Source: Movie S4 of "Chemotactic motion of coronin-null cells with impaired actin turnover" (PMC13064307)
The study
The authors film Dictyostelium discoideum cells lacking coronin A, a protein that regulates actin, in gradients of the chemoattractant cAMP, and compare their shape, actin distribution and movement with those of wild-type cells.

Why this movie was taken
It is one of several recordings of coronin-null cells stimulated with a micropipette filled with cAMP, which diffuses from the tip; the pipette is repositioned during the recording. The cells were starved and pulsed with cAMP for 5 to 6 h beforehand. No inhibitor is mentioned for this movie. Panels from left to right: bright-field; GFP-actin (green, all tagged actin); mRFP-LimEΔ (red, a marker for filamentous actin, labelled LimE); merge of green and red. The white dot in the fluorescence panels marks the pipette tip. Confocal imaging; the fluorescence is given as an average projection of six planes from bottom to top of the cells. The printed clock runs from 0 to about 380 s over 119 frames, about 3.2 s apart. Scale bar 10 µm.

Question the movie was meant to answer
How do cells without coronin A behave when the direction of the cAMP gradient is changed, in cell shape, movement and actin distribution?

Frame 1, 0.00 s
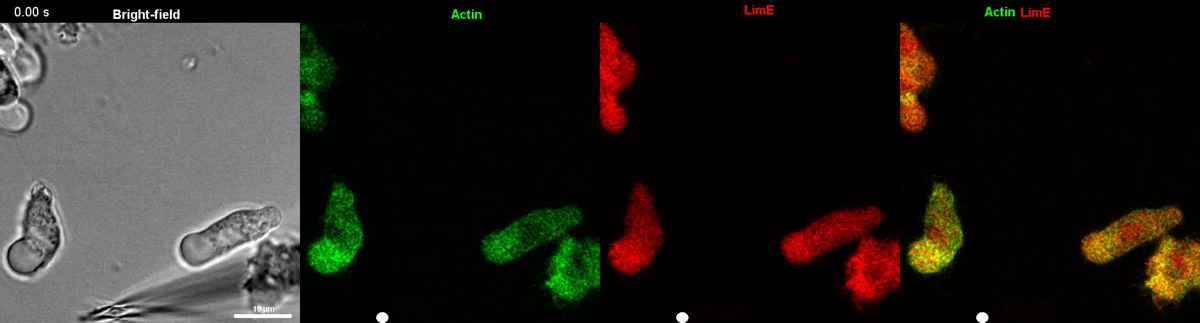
These are starved Dictyostelium cells, made responsive by cAMP pulses. In such cells cAMP normally binds surface receptors (mainly cAR1), and G-protein, Ras and Rac signalling drives Arp2/3-dependent actin polymerisation on the up-gradient side, while myosin II contracts the rear. The front lasts only if old filaments are dismantled and their subunits recycled. In vitro, mammalian coronin works with cofilin and Aip1 to do this (PMC4443854). In Dictyostelium, coronin A sits where actin turns over and its loss impairs motility, but early work saw no obvious change in filament assembly or localisation, and a role in developmental signalling has also been proposed (PMC5874285). Repositioning the pipette tests whether such cells can retire one front and build another, or must turn the existing one.

At the start, the two cells flanking the tip are already polarised. Each is elongated, with a granular body and a smooth, organelle-free, rounded lobe at the end nearer the pipette. These lobes are probably the leading ends, though one frame cannot show movement. GFP-actin and LimEΔ are both stronger in the left cell's lobe, suggesting filament enrichment there, although a thicker lobe would also look brighter in this projection. Neither cell shows a sharp F-actin crescent; signal extends through the whole body, part of it probably unbound probe. A spiky cell lies beside the pipette shaft, and others cluster at the far edge.

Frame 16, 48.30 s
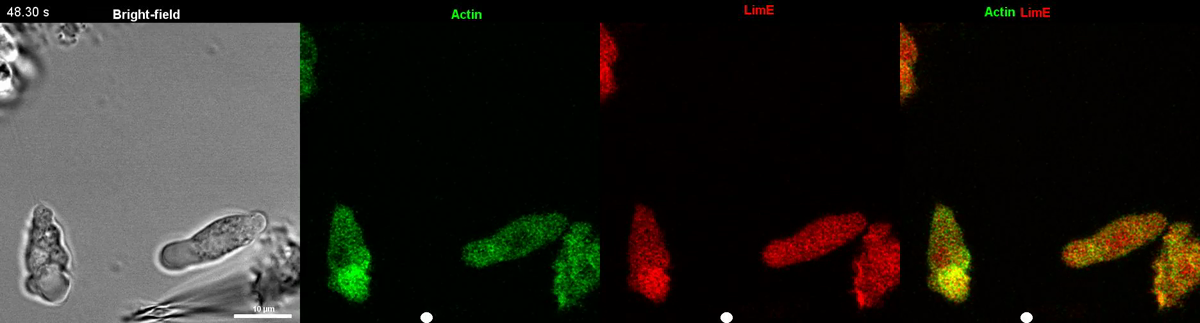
Both cells flanking the tip crawl with their smooth lobes in front, confirming these are leading ends, but they steer differently. The left cell repeatedly remakes its front. Its lobe swings downward by about 6 s and broadens into the body by 16 s. By 26 s a rounded lobe bulges from the side facing the pipette, and from 42 s new lobes bud from the lower end while the side lobe shrinks back. The tail follows by about 4 µm and the front gains about 5 µm. These changes begin before the pipette shifts, so they are not responses to it.

The left cell appears to pour its smooth front cytoplasm from one lobe to the next. Between 23 and 26 s the old front loses most of its LimEΔ and part of its GFP-actin, while the new side lobe is filled within one frame with both markers at nearly the same level, about twice that of the granular body. Such speed suggests transfer of material already there rather than new assembly; it could be mobile filaments, or free probe in thick, organelle-free cytoplasm. Fluid pressure probably helps push the lobe out, but in other Dictyostelium work a new bleb is almost devoid of F-actin (PMC5051935), so a classic bleb is not certain.

The right cell keeps one front and glides forward about 3–4 µm. The spiky cell transiently brightens in both markers at one edge. The pipette moves between about 42 and 45 s, too late to judge reorientation.

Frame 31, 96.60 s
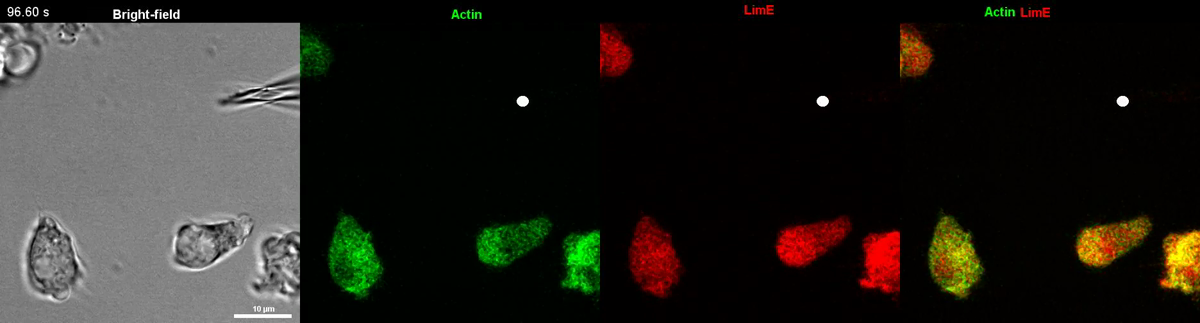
The gradient has now swung by roughly 100–125°, and the established fronts collapse before any clear replacement forms. The pipette lifts away after about 52 s and settles on the side of the cells' former rears by about 74 s.

The left cell had already bulged a smooth lobe from its leading end by 64 s, while the pipette was in transit. At 74 s an actin- and LimEΔ-rich lobe appears higher on the pipette-facing flank, but by 90 s it has merged into a broad body with more even signal, so this attempt at turning is not sustained. In the right cell, granules fill the once smooth front by about 74 s, so its hyaline zone is lost first. At 80–84 s a round, smooth lobe swells within the outline of the old front, probably on its upper surface, and the cell shortens abruptly, from about 18 to 16 µm in one frame and to 15 µm by 97 s. Both markers, evenly spread until then, rise in this lobe, LimEΔ nearly twofold, though thickening would contribute. Meanwhile its tail keeps moving in the old direction, by about 2–3 µm, so rear polarity outlasts the front and has not reversed.

The spiky cell compacts and brightens in both markers from about 71 s, perhaps through F-actin assembly with contraction, although thickening would contribute. A cell in the far cluster extends a smooth lobe roughly toward the pipette by 90 s, the clearest possible response.

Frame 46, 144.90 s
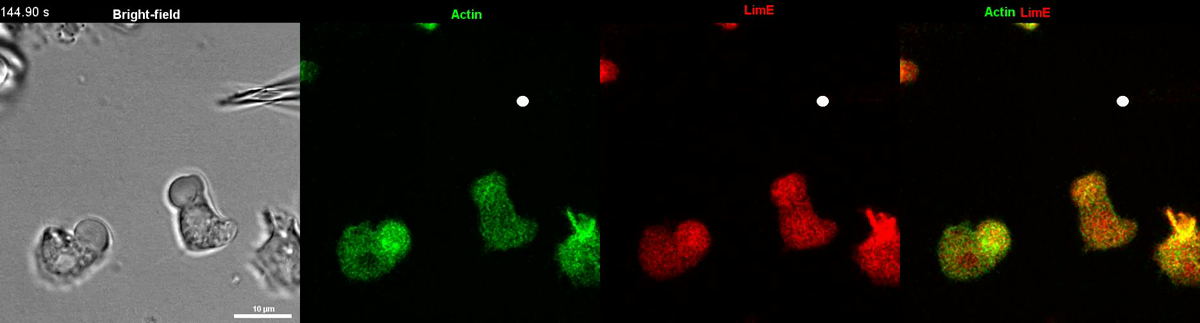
The two central cells now turn toward the repositioned pipette, the right one most clearly, by trying lobes in several directions beside the old fronts rather than swapping front and rear. In the right cell, a smooth, organelle-free lobe bulges from the pipette-facing flank of the old front by 100 s. Successive lobes then carry the leading end about 8 µm up-gradient. The former tail was closer to the pipette but does not become a front: until about 130 s it keeps advancing in the old direction, by a further 3 µm, leaving an L-shaped cell. Residual polarity therefore probably biased the choice, with the rear responding later than the front.

The left cell bulges a small lobe at its old leading end at 97–106 s, then one on the pipette-facing flank at 113 s, which merges into the body. By 135 s its pipette-facing corner is rich in GFP-actin and LimEΔ, and by 142–145 s a large lobe, strong in both markers, bulges there.

Sudden rounded expansion, narrow necks and later flattening suggest bleb-like, pressure-driven protrusion. Each lobe carries both markers throughout from its first frame, however, so it is not clearly free of F-actin, and polymerisation could contribute.

The spiky cell extends LimEΔ-rich projections. The far-cluster cell I called the clearest responder has largely left view by 113 s, so its response was not sustained here.

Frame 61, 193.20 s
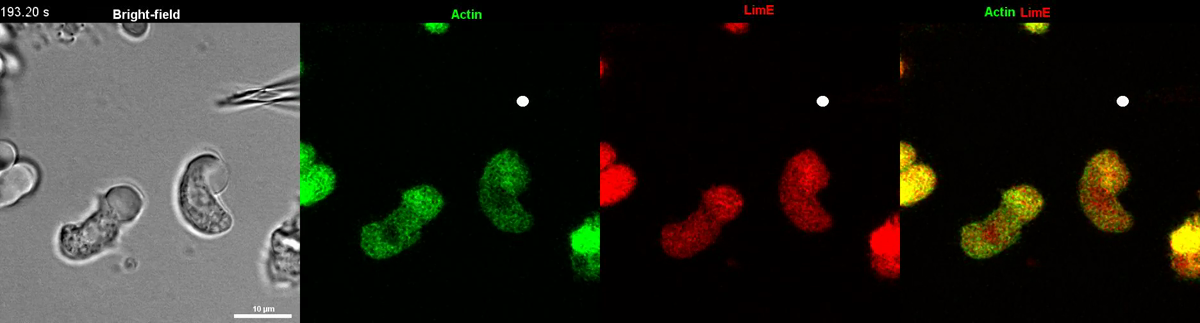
Both central cells now keep climbing toward the stationary pipette, so each sustains its new polarity, but they advance in pulses. In the left cell, the 145 s lobe is absorbed into the body and a thin, actin- and LimEΔ-containing projection appears at the leading end by 161 s. A second smooth lobe follows at 167 s, then a small, ragged front, then a third lobe past a neck at 193 s. The cell probably alternates bleb-like expansion with actin-driven projections. The front gains about 8 µm and the tail about half that, so the cell lengthens.

The right cell advances about 4 µm through similar lobes by 167 s, then stalls. Its tail barely moves, suggesting weak retraction or strong adhesion, and the body bends into a crescent. At 193 s a lobe bulges on its concave side, with somewhat raised LimEΔ.

The spiky cell concentrates both markers at its pipette-facing end, although this signal is saturated. Smooth-lobed material, from one cell or two, enters from the far side.

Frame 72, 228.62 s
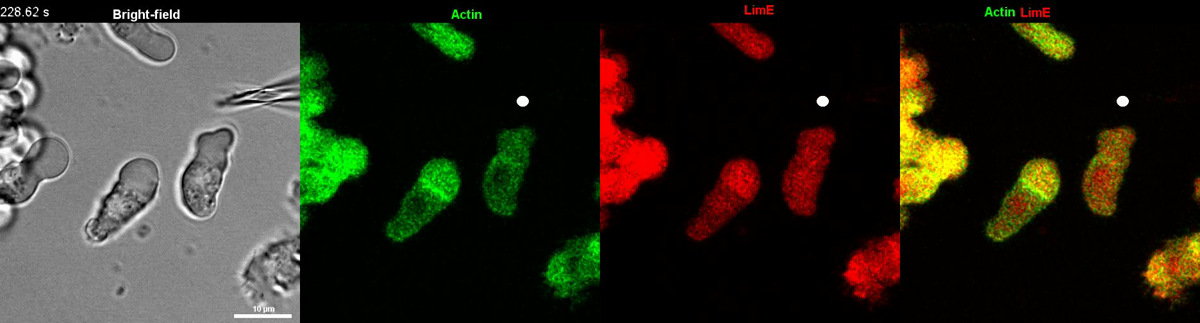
The left cell now gives the strongest evidence yet for a bleb-like step. Its lobe flattens into a blunt front, where both markers, GFP-actin most clearly, build into a bright edge by 206–212 s. Small buds emerge beyond that edge at 216–219 s and swell into a smooth lobe by 222 s, leaving the actin as a band across the cell. The membrane has probably detached from its cortex and been pushed out by cytoplasmic pressure. In other Dictyostelium work such blebbing needs myosin II, and the left-behind actin fades within a few seconds (PMC5051935). Here myosin is not reported, and companion coronin-null cells keep large smooth fronts under a blebbistatin derivative, so the source of pressure is open. The stranded band persists to 229 s with granules mostly behind it, perhaps acting as a sieve. The new lobe is filled with both markers, and LimEΔ marks the band less distinctly. Missing coronin could slow the band's dismantling, but this needs a wild-type comparison.

The tail now advances about 5 µm, matching the front. In the right cell, the concave-side lobe fills the bend, then new lobes emerge toward the pipette from about 209 s. Its tail finally retracts about 3 µm and the body straightens.

Smooth-lobed cells enter from two sides, broadly toward the pipette. The spiky cell looks dimmer and broader, probably spreading, without a clear turn.

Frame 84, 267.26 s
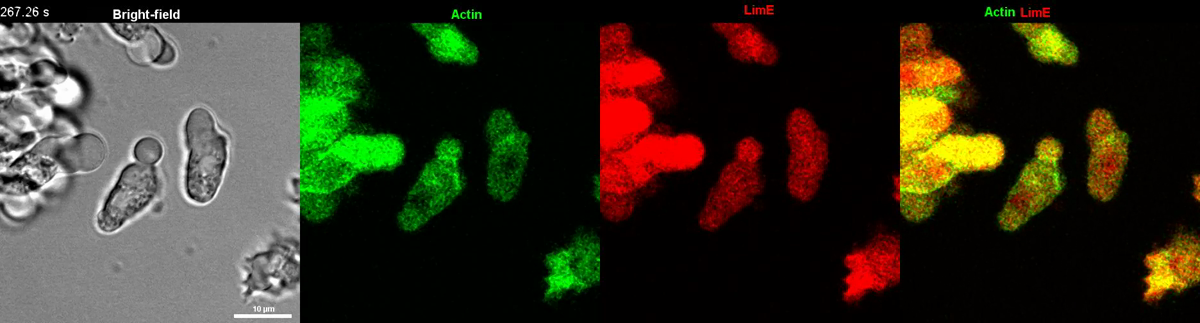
The two central cells keep advancing by replacing one front with another, and the left cell switches between protrusion types. Its lobe loses its sharp base by 235–240 s, while the GFP-actin band remains, still recognisable near 245 s, some 25 s after it was stranded. From 232 s a thin, pointed projection containing both markers grows toward the pipette; by 245 s a smooth bulge starts beside it, and by 248 s this is a round lobe, with GFP-actin left along the flank where the projection stood. In other Dictyostelium work, blebs often start in concave membrane flanking a pseudopod (PMC5532237), which could explain this position. By 267 s a small round lobe buds past a neck. The front gains about 4 µm and the tail about 3 µm.

The right cell bulges on the side of its front away from the pipette from 245 s, then moves about 2.5 µm, its tail keeping pace. LimEΔ rises briefly in that front.

The pipette starts to move between 254 and 258 s and has left view by 267 s. Both cells still protrude, but it has been gone too briefly to test whether polarity outlasts the gradient. The spiky cell compacts and brightens again, without a clear turn.

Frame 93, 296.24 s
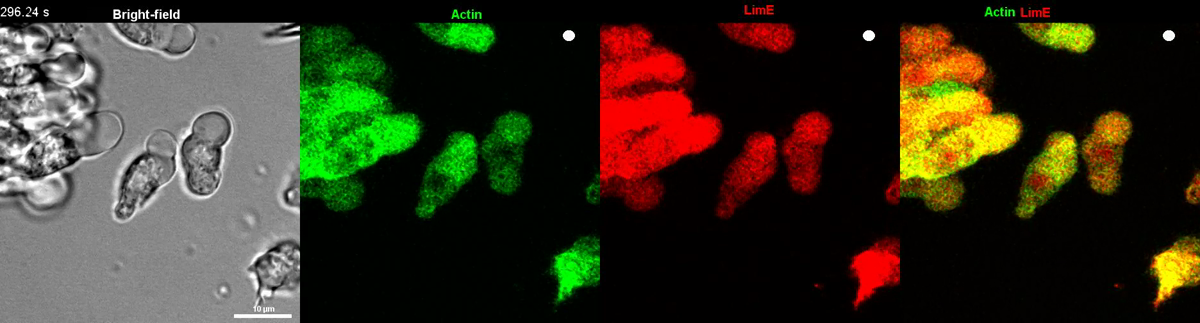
The pipette is back by 270 s, at a new position ahead and to the side. Both central cells adjust by redirecting existing fronts, which avoids building new ones at the rear.

The left cell's bud swells by 270 s and blends into the body, and a lobe bulges at 283 s on the flank that faces both the pipette and the neighbouring cell, so the gradient alone need not explain it. Both markers fill the lobe. The front then becomes rich in both markers, and the tail follows by 3–4 µm. The round LimEΔ-positive, GFP-actin-poor spot behind is probably the nucleus, not F-actin.

The right cell errs first: at 280 s a smooth lobe swells toward its neighbour and away from the pipette, leaving GFP-actin along the old front's flank, and the two cells' lobes touch by 283 s. A new lobe at 293 s then points toward the pipette, though the front makes little net advance. Lobe siting thus seems only loosely biased by the gradient, although the neighbour could also attract it.

The cell at the upper edge and several clustered cells also extend broadly toward the pipette. The spiky cell loses spikes and trails a pointed process, perhaps beginning to polarise.

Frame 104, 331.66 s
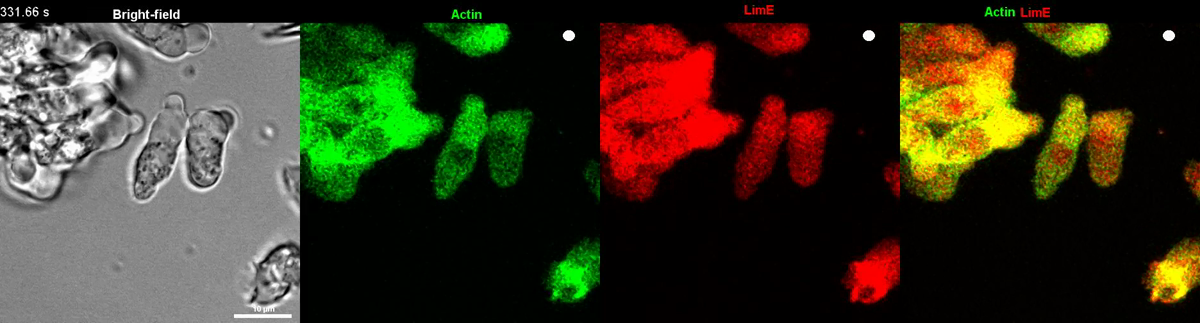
With the pipette stationary, the left cell keeps its redirected polarity, while the right cell shows that repeated lobe formation need not produce progress. The left cell's front swells into a round, necked lobe by 300–303 s and is absorbed. A small bud at 316 s then expands into another lobe within about 3 s. Its front turns flat and ragged by 328 s, and at 332 s a fresh knob buds beyond it. Such speed suits pressure-driven expansion followed by cortical rebuilding. The front gains 6–7 µm and the tail about 5 µm.

The right cell points toward the pipette at 303 s, bulges toward its neighbour from 306 s, then redirects toward the pipette at 319 s, netting only about 1 µm. Its lobe siting remains loosely controlled, perhaps influenced by contact.

The foremost cluster cell cycles similarly. Both markers stay strongest behind its lobe, possibly stranded cortex, though thickness and saturation prevent certainty.

The spiky cell withdraws its trailing process and rounds up around a marker-free hollow, perhaps a vacuole or macropinocytic cup, weakening my suggestion that it was polarising.

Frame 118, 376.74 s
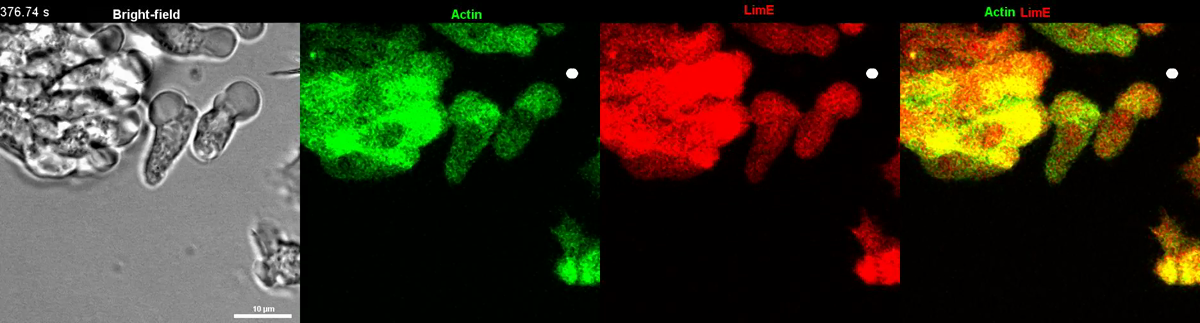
The two central cells exchange roles: the right cell now climbs efficiently, while the left cell falters with a split front. The right cell's small knob swells toward the pipette by 335–338 s, and successive smooth fronts follow. The pipette moves by 348 s and leaves view at about 361–364 s; as it returns at 367 s the front bends toward its new side. By 374–377 s a round, necked lobe bulges there. The front gains about 6 µm and the tail 4–5 µm, so its earlier stall was temporary.

The left cell's knob swells into a lobe by 335 s. From 367 s two protrusions compete: a narrow, GFP-actin-rich one nearer the pipette and a smooth, round one facing the cluster. The round lobe dominates by 374–377 s, leaving GFP-actin at its base and pipette-facing corner, consistent with a bleb stranding cortex. The tail still retracts about 3 µm, so the cell shortens.

The spiky cell extends a ragged projection broadly toward the pipette. These coronin-null cells can reorient, but their steering remains error-prone; attributing that to coronin loss needs wild-type comparison.

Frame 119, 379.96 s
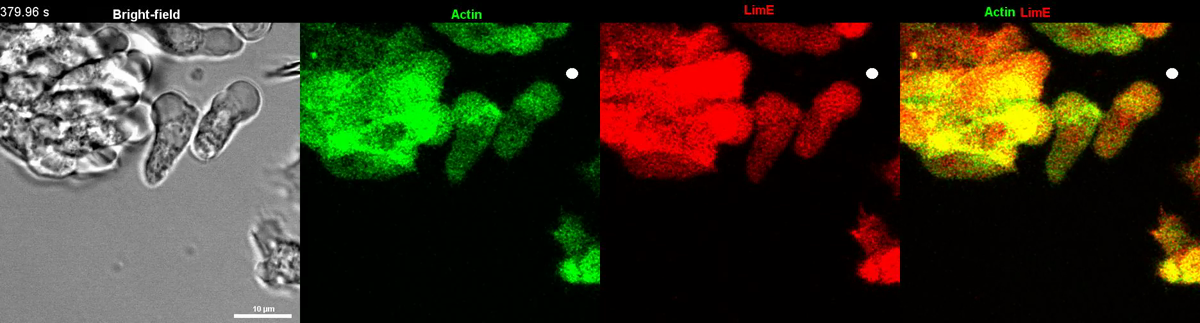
The right cell is absorbing its newest front into the body without advancing further. Within about 3 s, the neck behind the lobe widens and its sharp base becomes less distinct, while the front and tail hardly move. This completes the cycle seen before: fast swelling, then blending as cytoplasm and granules probably flow in and a cortex re-forms. Both markers fill the lobe without a clear F-actin crescent.

The left cell also stays in place, and its round lobe is blending into a broader, blunter front. GFP-actin remains concentrated at the pipette-facing corner, about as strong as 3 s earlier, without an equally clear LimEΔ signal. This could be persistent stranded cortex or a competing projection that still aims correctly, so the dominance I gave the round lobe may not last. A cluster cell beside it fills out its smooth front. The spiky cell keeps its ragged projection.

The movie thus ends with both cells still polarised, between pulses of advance.

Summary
In Dictyostelium, cAMP receptors bias where the cortex protrudes, while actin rebuilding and myosin-driven contraction turn protrusions into movement. These coronin-null cells advance in pulses: a smooth, organelle-free lobe swells within seconds, blends into the body, and another follows. Each lobe carries GFP-actin and LimEΔ from its first frame.

Both central cells begin polarised (0 s). After the pipette moves to a new side (settled by 74 s), a swing of about 100–125°, their fronts round up and they make false starts. The right cell turns from 100 s and the left from about 135–145 s, using lobes beside the old front, while the right cell's tail keeps moving about 6 µm in the old direction until about 130 s. Both then climb toward the stationary pipette. At 206–222 s a lobe emerges beyond an actin-rich edge in the left cell, leaving a GFP-actin band that lasts to about 245 s, probably cortex stranded by a bleb. After the pipette reappears at a new position (270 s), both redirect existing fronts, the right after an error. The right cell stalls until 332 s, then advances, while the left splits its front (367 s). Clustered cells also move broadly toward the pipette.

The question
The movie answers this partly. Coronin-null cells can reorient: after the large swing, fronts collapse and probe several directions, one lateral lobe wins, and the tail follows last (64–145 s); the new polarity is then sustained (145–229 s). Smaller shifts mainly bend existing fronts (270–296 s, 348–377 s). Steering is error-prone, with misdirected lobes (280, 306 and 367 s) and stalls. GFP-actin and LimEΔ often fill leading lobes, rarely as a sharp crescent, and GFP-actin can remain as a band behind one (222–245 s). The spiky cell shows no sustained turn. In the companion wild-type film, cells instead have flat, spiky fronts with sharp LimEΔ edges and no such round lobes, and the one followed cell also needed roughly 20–40 s to build a new front. The difference in shape is therefore plain, whereas two well-followed cells here and thickness effects in the projection prevent attributing delay or errors to coronin loss.

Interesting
1. The GFP-actin band outlasts its lobe's emergence by about 25 s, whereas in confined Dictyostelium with coronin such scars fade within a few seconds (PMC5051935). LimEΔ marks it less distinctly. Slow cortex dismantling, or actin structures that LimEΔ binds poorly, could explain this. I am fairly confident of a stranded cortex, but unsure of its cause. Membrane labelling, single-plane imaging, photobleaching and coronin rescue would test it.

2. The lobes may not be ordinary blebs. Dictyostelium blebs start almost devoid of F-actin and need myosin II (PMC5051935), but here the left cell's new lobe at 26 s holds both markers at about twice the body's level as its old front loses them. Companion coronin-null cells also keep large smooth fronts under a blebbistatin derivative. Mobile actin-rich cytoplasm may be pushed from front to front; confidence is moderate. A volume marker with a photoswitchable actin would separate transfer from assembly and thickness.

3. Some lobes start in concave or flanking membrane (193 and 245–248 s) and some face neighbours (280, 306 and 367 s). Membrane tension, contact or cAMP released by neighbours could compete with the pipette, but random siting remains possible; confidence is low. Mapping curvature before each lobe, and comparing isolated with paired cells, would separate these explanations.

